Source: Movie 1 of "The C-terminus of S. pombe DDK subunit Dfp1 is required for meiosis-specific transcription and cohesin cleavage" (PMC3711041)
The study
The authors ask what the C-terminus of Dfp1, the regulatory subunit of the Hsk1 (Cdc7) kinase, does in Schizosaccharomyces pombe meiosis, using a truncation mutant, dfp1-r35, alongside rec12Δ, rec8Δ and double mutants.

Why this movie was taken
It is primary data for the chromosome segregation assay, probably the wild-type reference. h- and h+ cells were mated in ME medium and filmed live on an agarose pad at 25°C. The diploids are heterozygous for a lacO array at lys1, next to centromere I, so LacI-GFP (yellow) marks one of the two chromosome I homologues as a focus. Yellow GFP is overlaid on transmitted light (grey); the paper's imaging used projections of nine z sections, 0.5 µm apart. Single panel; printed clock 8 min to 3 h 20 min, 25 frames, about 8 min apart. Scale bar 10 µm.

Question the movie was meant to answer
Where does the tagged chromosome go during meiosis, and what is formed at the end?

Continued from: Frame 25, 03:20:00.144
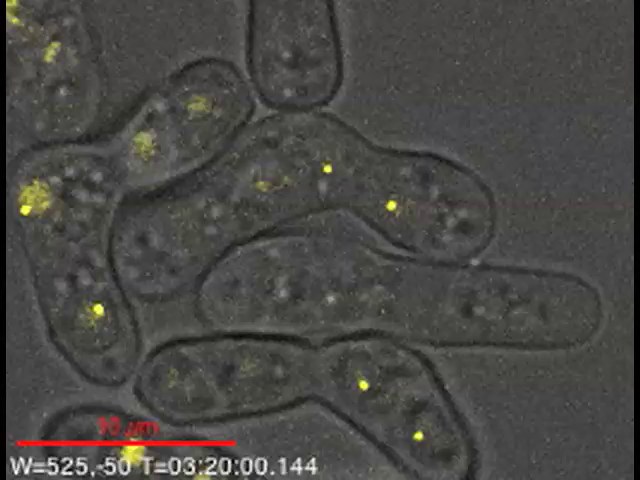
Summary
In fission yeast meiosis, homologous centromeres part at meiosis I while centromeric Rec8 cohesin holds sisters together. Meiosis II then separates the sisters. Three zygotes show this at different stages through LacI-GFP beside centromere I of one homologue. The central zygote goes through anaphase I between 8 and 16 min, when a focus-free nucleus moves away from one carrying both tagged sisters. These nuclei reach about 12 µm apart at 24 min, then relax to 7 µm by 40 min. The sisters stay within about 1 µm until 72 min and lie 5.5 µm apart at 80 min. The lower zygote starts with both sisters on one side; they separate to 2.2 µm at 64 min and 8 µm at 72 min. The left zygote already shows four compact nuclei by 16 min, and its cytoplasmic LacI-GFP clears by 24 min, so it has probably just left meiosis II. Once anaphase II ends, sister nuclei draw back and then wander, with the central and lower pairs both about 3.4 µm apart at 3 h 20 min. An unlabelled cell between them grows from about 10.5 to almost 19 µm at one end, probably a mating projection. Separase, Rec8 and spindles are inferred, not imaged.

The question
The movie answers this partly. Where the tagged chromosome goes is clear: its two sisters travel together at meiosis I (central zygote, 8 to 16 min) and go to separate nuclei at meiosis II (lower, 56 to 72 min; central, 72 to 80 min). They remain apart to the end. Four nuclei, two of them tagged, are seen in the left and lower zygotes (left from 16 min, lower from 80 min), though the lower untagged pair is often faint. The central zygote's fourth nucleus is only inferred. What forms at the end is less clear. In the left zygote, the most advanced, a nearly closed oval contour about 3 µm across surrounds a tagged nucleus at 3 h 12 and 3 h 20 min, probably an immature spore, but no mature wall appears. In another movie of the series, one zygote shows clear spore outlines only about three hours after its foci part, so this film probably ends too early for the central and lower zygotes. The pattern fits wild type, but three zygotes cannot prove genotype.

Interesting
Sister centromeres separate and rejoin before anaphase II: central foci are about 0.6 µm apart at 16 min, then merge before widening later. Pericentromeric chromatin may stretch under spindle force while Rec8 holds. The movement is fairly certain, though projection contributes; the cause is a guess. Fast imaging with tagged tubulin and Rec8 would test it.

Nuclear LacI-GFP falls at anaphase II to about a third of its earlier level in the central and lower zygotes, while the post-meiotic left zygote stays nearly constant, so focus or bleaching alone does not explain it. This fits the known transient leakage of nuclear proteins at anaphase II (PMC4735346). Around the tagged foci it returns within 8 min in the central zygote but hardly at all in the lower one. I am fairly sure of the loss and less sure why recovery differs; resealing, LacI-GFP supply or focus may vary. An NLS-tagged fluorescent protein with an envelope marker would test it.

Nuclei recoil after both divisions (12 to 7 µm after anaphase I; 8 to 5.6 µm and 5.5 to 3.9 µm after anaphase II). Spindle disassembly may release elastic tension, or cytoplasm or forespore membranes may push nuclei inward. The recoil is clear but its source is not. Imaging tubulin and the forespore-membrane protein Psy1, with laser cutting of late spindles, could distinguish these.

